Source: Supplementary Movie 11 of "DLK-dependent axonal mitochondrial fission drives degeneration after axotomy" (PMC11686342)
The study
The authors cut single axons of cultured human iPSC-derived glutamatergic neurons (i3Neurons) with a two-photon laser, film the axon live, and test what the kinase DLK (dual leucine zipper kinase) does in the response to injury.

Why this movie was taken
It is the wild-type control, to be compared with a matching movie of DLK knockout neurons. Mitochondria carry a mitochondria-targeted GFP (mitoGFP, green); the axon itself is not labelled. Single panel: one narrow vertical strip along an axon, on the side of the cut still connected to the cell body. The cut site is not marked in the frames. 53 frames; the printed clock runs from 00:00 to 04:20 (min:s, although labelled 'sec'), about 5 s per frame. The methods describe five images taken before the cut, then 5 min of imaging after it; whether the pre-cut images are included here, and in which frame the cut falls, is not stated. Scale bar 10 µm.

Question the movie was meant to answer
Do the number, shape or position of mitochondria in a wild-type axon change after the axon is cut, and if so, how soon and where along the axon?

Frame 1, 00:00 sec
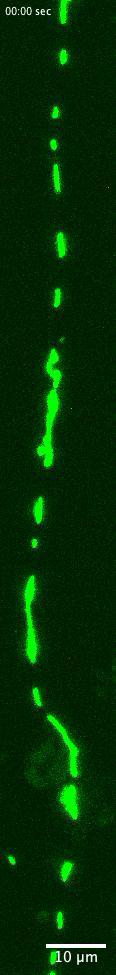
This axon belongs to a human iPSC-derived glutamatergic neuron, and mitoGFP reveals only its mitochondria, so the line of organelles traces the unlabelled shaft. In axons generally, kinesin and dynein carry mitochondria along microtubules, while many others sit docked, supplying ATP and buffering calcium. Their length reflects a balance between fusion (mitofusins, OPA1) and fission driven by DRP1. Severing an axon lets calcium flood in through the torn membrane, which can depolarise mitochondria, halt their transport and promote fission. DLK, a kinase that relays axon damage through JNK signalling, is present in this wild-type neuron; the movie sets the baseline against which its loss will be judged.

At clock 00:00 the mitochondria form a mixed, largely tubular population spread along roughly 160 µm of axon. Short rods about 2–5 µm long alternate with mitochondrial stretches of about 10–20 µm, the longest of which is lumpy and may be several overlapping organelles. Even the two small mitochondria in the close-up are slightly elongated, and the long tubules keep smooth, continuous matrix signal, so there is no widespread fragmentation or swelling. This looks like an uninjured state, but it could also be the first moments after the cut. One frame cannot show which mitochondria are moving.

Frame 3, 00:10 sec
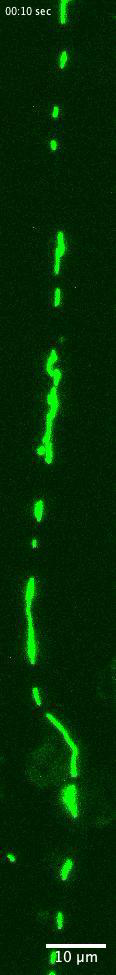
One rod-shaped mitochondrion, about 5 µm long, is being hauled along the axon while its neighbours stay docked. It leaves its place beside two small mitochondria, covers roughly 7 µm in the first 5 s and about 6 µm in the next, and by 00:10 overlaps the neighbour ahead, its leading end already beyond it. That speed, about 1.2–1.5 µm/s, fits motor-driven transport on microtubules, not diffusion or axon recoil, because the surrounding mitochondria hold their positions. Kinesin or dynein, linked through Miro and TRAK adaptors, is the likely engine; which one is unclear because the direction of the cell body is not marked.

The apparent loss of one mitochondrion therefore reflects overlap, or possibly fusion, and not degradation. Long tubules remain intact. In other neurons, high calcium stops mitochondria through Miro, so this run suggests that injury calcium has not strongly affected this stretch, either because the cut has not happened or because its effects have not arrived.

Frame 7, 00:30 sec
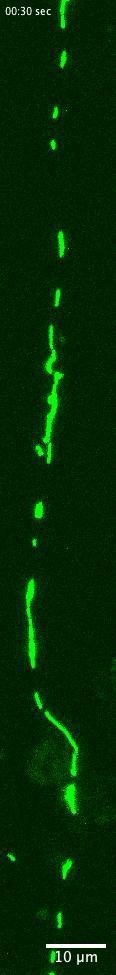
The travelling mitochondrion keeps moving in the same direction, passing two docked neighbours without staying joined to either. It clears the first by 00:15, slows to roughly 0.3–0.5 µm/s while sliding alongside the second, then pulls free at about 1 µm/s and reaches the near end of the long, lumpy stretch by 00:30. Both neighbours remain in their original places at much their original lengths, so the overlap in the previous note was passing traffic, not lasting fusion; a brief exchange of contents cannot be excluded. The slowdown probably reflects crowding in the narrow shaft or docking tethers, with the motors staying engaged.

At the far end of the lumpy stretch, a small mitochondrion that seemed to touch it is seen apart by 00:20. The mitoGFP signal is fading and every organelle's outline is narrowing, so this is probably a docked neighbour no longer blurred into the stretch, not a fission. The other long tubules remain continuous. Sustained transport and preserved length still give no sign of an injury response along this segment.

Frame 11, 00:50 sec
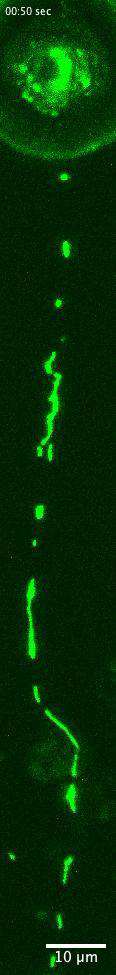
The axon is severed between 00:45 and 00:50, so everything before this is uninjured baseline. That baseline is not static: by 00:45 the rod about 130 µm from the future cut stretches somaward from roughly 3.5 to 6 µm, and the slender tubule at 107–117 µm loses signal at its bend, leaving its somaward limb a nearly separate rod. The earlier traveller was moving toward the soma, making dynein its likely motor; it merged into the lumpy stretch by 00:35.

At the cut, a round body, brightest at its core, abruptly fills the end of the strip, probably a laser-induced cavitation bubble with glowing damaged material; it hides the mitochondria nearest the cut. Within one 5 s interval, the rods just beyond it shorten, from about 4 to 3 µm and from about 3 to 1.5 µm. Another dot, probably the nearest visible organelle displaced about 5 µm somaward, has also rounded. Each rod becomes one body, arguing for contraction or swelling, not fission. Calcium or osmotic shock from the torn membrane is plausible; recoil may contribute, as nearby organelles shift almost 1 µm somaward. The long tubule at 85–100 µm shortens only from about 15 to 13.5 µm, and the stretched rod at 130 µm draws partly back.

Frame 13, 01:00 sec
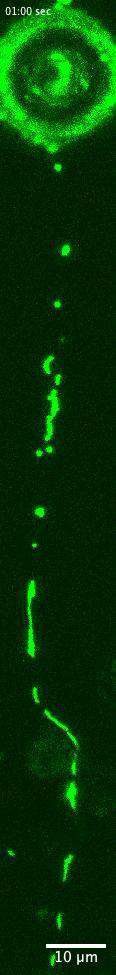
The injury response is spreading somaward along the axon, and the lumpy mitochondrial stretch, about 45–65 µm from the bubble's centre, is now breaking up. Between 00:50 and 00:55 a hooked piece and a small fragment separate from its cut-facing end, while two short rods at its far end round into dots and the oval mitochondrion beyond, roughly 75 µm away, becomes nearly round. By 01:00 the remainder is shorter and beaded.

This near-to-far order suggests an influence spreading from the wound, probably calcium entering through the torn membrane or what it sets off, with osmotic change an alternative. Constriction and DRP1-driven fission could yield the pieces, although some may be overlapping organelles pulling apart as they contract; the hook in particular already joined the rest only by a narrow contact. The long tubule about 85–100 µm away stays continuous but continues to shorten slightly, to about 13 µm.

The dot nearest the bubble moves about 1.5 µm cutward as the bubble's edge retreats, while its neighbours hardly move, so the bubble probably pushed it earlier and is now releasing it.

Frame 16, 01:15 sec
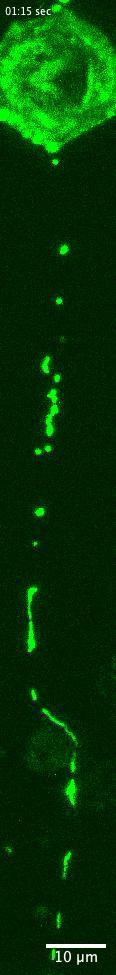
The response is now plain in the long tubule about 85–100 µm from the bubble's centre. Its ends thicken as its middle thins, it shortens from about 13 to 11 µm, and by 01:15 a narrow pinch marks the waist. Signal still bridges the pinch, so division is not established; DRP1 constriction or matrix swelling and redistribution toward the ends could both produce this form. The short rod just beyond, about 104 µm away, also starts to contract, from about 3 to 2 µm, whereas the slender tubule and rods farther somaward largely keep their shapes.

The lumpy stretch, affected earlier, resolves into beads, with a gap or deep constriction near its cut-facing end by 01:15. These organelles barely move, so they are remodelling in place, consistent with a calcium-dependent response, though calcium is not imaged.

At the cut, the ring collapses by 01:05 into a filled, angular body. The nearest dot shifts about 1 µm cutward and then stops, as expected for brief mechanical relaxation rather than sustained transport.

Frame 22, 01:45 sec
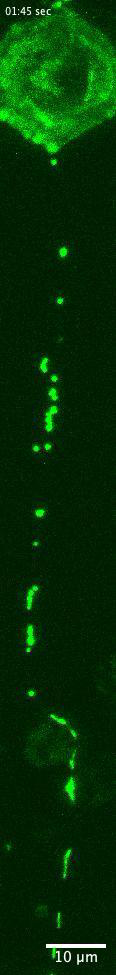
The long tubule that was pinched at 01:15 now splits, the clearest division so far. Its waist thins, holds a small bead at 01:30 and empties by 01:35, leaving a gap of nearly 3 µm by 01:45. Its outer ends barely move, so the matrix has drawn back into two short, thick pieces rather than motors pulling it apart. A small bud also pinches from the somaward end. In chick sensory axons, blocking DRP1 abolishes the extra fission after axotomy (PMC8209475), so DRP1 constriction is likely here, although matrix GFP cannot exclude a thin outer-membrane bridge.

The change has moved farther somaward. The neighbouring short rod rounds into a dot by about 01:25, and the main limb of the slender tubule, roughly 107–110 µm from the bubble's centre, shortens at its cut-facing end and breaks from 01:35, cutward of the bend that had already thinned before injury. Rods beyond about 125 µm keep their shape. The response took seconds to reach the lumpy stretch but about 45 s to reach here. Calcium may still be the trigger, but in this study's calcium movie (Supplementary Movie 2) the indicator rises along about 150 µm of axons within one 5 s frame, so a slower downstream step, or an unresolved gradient of higher calcium, probably sets this pace.

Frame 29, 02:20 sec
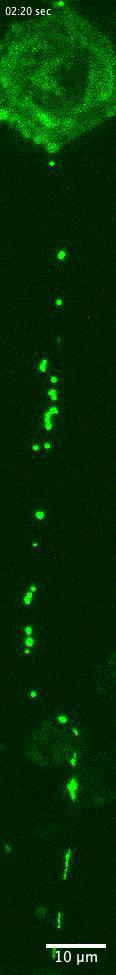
The injury response keeps moving toward the soma, but more slowly, and mitochondria it has already reached keep remodelling. The main limb of the slender tubule, 107–110 µm from the bubble's centre, is now clearly two bodies. Its cut-facing piece contracts steadily from about 3 µm to a 1.5 µm oval by 02:20, and its partner shrinks toward a dot. Continued rounding after separation suggests that loss of tubular shape is a process alongside fission, probably matrix swelling or loss of cytoskeletal tension.

Among the halves of the tubule that split earlier, the somaward one constricts from about 01:55 into two touching beads. The other shortens while a neck forms between it and a small bead at its cut-facing tip; full membrane separation is unproven in both.

The rod near 115 µm has now been reached, shortening by about a third, from roughly 3 to 2 µm, while keeping a tail. The larger mitochondrion near 120 µm changes little, and the tubules near 130 and 140 µm stay slender. Mitochondria nearer the cut remain round and essentially stationary, with neither recovery nor resumed transport.

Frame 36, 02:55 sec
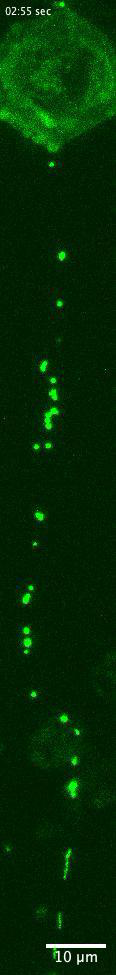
The injury response advances only slightly further toward the soma. The rod near 115 µm draws in its tail and becomes a compact oval of about 1.5 µm, and just beyond, near 120 µm, the larger, lumpy mitochondrion now begins to shorten clearly, from about 3.7 to 3 µm. The tubules near 130 and 140 µm remain slender without shortening. The change took roughly another minute to cover these last 5–10 µm. A weakening or slow signal downstream of calcium would explain this, though intrinsic differences among mitochondria could contribute.

Behind the front, the products of the tubule that split keep dividing as well as compacting. The two touching beads of its somaward half become separated by a dark gap from about 02:40. The cut-facing half does the same: the neck to its small tip bead empties between about 02:25 and 02:40, leaving a separate bead beside a short oval. One tubule has thus produced five distinguishable bodies, counting the earlier bud, which strengthens the case for repeated fission, although a thin outer-membrane bridge would be invisible.

Nearer the cut, mitochondria stay rounded and stationary, without visible recovery.

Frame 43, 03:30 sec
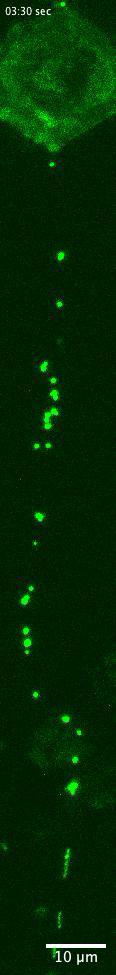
The injury response has advanced no farther than about 120 µm from the bubble's centre. There the larger, lumpy mitochondrion finishes drawing in its somaward tail, shortening from roughly 3 to 2.5 µm by about 03:15 and then holding; no piece separates, so this is contraction or swelling, not division. Just 10–15 µm farther toward the soma, the tubules near 130 and 140 µm stay slender and keep their length. That sharp difference could mark where the signal is too weak or too late to act, or these tubules may simply be more resistant.

Behind the front, the gaps left by earlier splitting persist, but remodelling is not wholly finished. The mitochondrion about 75 µm away, round for the past minute or more, becomes lobed, and the remaining piece of the lumpy stretch looks more distinctly beaded. Neither re-elongation nor resumed transport is visible about 2 min 40 s after the cut. The response began within seconds, too fast to depend on DLK-driven transcription, although local kinase signalling remains possible.

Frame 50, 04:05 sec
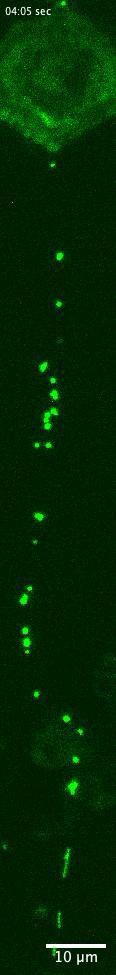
The axon has settled into a nearly stable post-injury state. From 03:30 to 04:05, about 3 min 15 s after the cut, no mitochondrion clearly divides, fuses or travels. The mitochondrion about 75 µm from the cut stays lobed, the compacted one near 120 µm holds its lumpy shape, and the tubules near 130 and 140 µm remain slender, so the response has not passed beyond about 120 µm in this window. Whether it has ended or only paused cannot be told from these frames.

Behind that limit, the rounded mitochondria keep bright, sharply bounded mitoGFP. Their inner membranes have therefore probably not ruptured, which argues for remodelling or limited swelling rather than lysis, though matrix GFP cannot report membrane potential. The lack of re-elongation suggests fusion has not begun to restore the network. Absent traffic fits transport arrest, but only one clear traveller was seen before the cut, so that evidence is weak.

The angular body at the cut has persisted for three minutes while dimming, so it is more likely laser-damaged material than a surviving cavitation bubble.

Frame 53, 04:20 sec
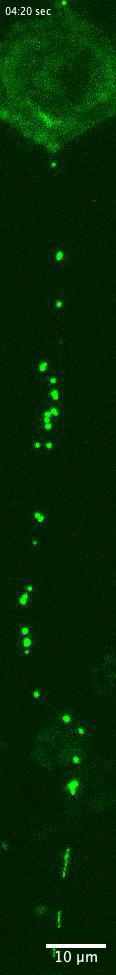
The axon stays in its post-injury state to the end of the movie, about 3.5 min after the cut, with one small late change. The mitochondrion about 75 µm from the cut, which rounded within seconds of injury and later became lobed, elongates slightly and by 04:20 shows two clear, touching lobes. This could be a slow DRP1 constriction, or two already adjoining organelles turning into view. The lobes remain in contact, so division is not shown, but remodelling behind the front is not entirely finished.

All other mitochondria hold their shape and place, and the tubules near 130 and 140 µm remain slender. In this wild-type axon, then, injury rounds mitochondria within seconds nearest the cut, fragments the longer ones over the next seconds to minutes, and reaches about 120 µm by around 2 min, raising their number mainly by local splitting with little change in position. Calcium entry remains the likely trigger, untested in this axon, and DLK's part can be judged only against the knockout.

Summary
In this wild-type axon, docked mitochondria form rods and long tubules whose shapes reflect the balance of fusion, fission and cytoskeletal tension. Before the cut, one rod travelled somaward at up to 1.5 µm/s, probably on dynein, one near 130 µm stretched, and the slender tubule at 107–117 µm thinned at its bend. The axon was severed between 00:45 and 00:50. The nearest visible mitochondria rounded by 00:50; the lumpy stretch 45–65 µm away was breaking up, and the oval at 75 µm had rounded, by 00:55–01:00. A tubule 85–100 µm away, about 15 µm long before injury, shortened, pinched by 01:15 and divided by 01:35; both halves divided again by about 02:40. Change reached 107–110 µm by 01:35, 115 µm by about 02:05 and 120 µm between 02:20 and 03:15, and no farther by 04:20. Most organelles then held their rounded form and place, with no visible recovery. Calcium entering the torn membrane is the likely trigger, but it was not imaged here.

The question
Shape and number change; position hardly does. Comparing 00:50 with 04:20, about 17 distinguishable mitochondria become about 24, or a few more if touching lobes count, mostly by splitting in place, although some may be overlapping organelles that separated. Rounding begins within 5 s nearest the cut, reaches about 120 µm after roughly 2 min, and spares tubules near 130 and 140 µm. Apart from the pre-cut traveller and brief displacement beside the bubble, mitochondria stay within a few micrometres. The movie answers this clearly for shape and timing, partly for number, and weakly for transport, as only one traveller was seen. It follows one axon for 3.5 min; DLK's role requires the knockout.

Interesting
First, the front slows more than simple diffusion predicts: about 75 µm within 10 s, 107–110 µm by 45 s and 120 µm by about 2 min. Slow calcium spread is an unlikely reason, because in this study's calcium movie (Supplementary Movie 2) the indicator rises along about 150 µm within one 5 s frame and stays raised for minutes. A slower step after calcium, such as uptake into the matrix, is a candidate: in chick sensory axons, blocking the mitochondrial calcium uniporter prevents shortening after axotomy (PMC8209475). Imaging matrix calcium with mitochondrial shape would test it.

Second, rounding and division appear separable, with moderate confidence. The rods near the cut and at 104, 115 and 120 µm contract without dividing, whereas the long tubule splits repeatedly while its pieces contract. Length may decide which happens. DRP1 loss should block division but might spare rounding; an outer-membrane marker would show true scission.

Third, a sharp boundary separates contracted mitochondria at 120 µm from slender ones at 130 µm. This could mark a weakening signal, a delay or resistant organelles. It is probably not a fixed limit, since fission spreads farther in the study's Supplementary Movies 4 and 6. Longer imaging of this stretch would show whether the response resumes.

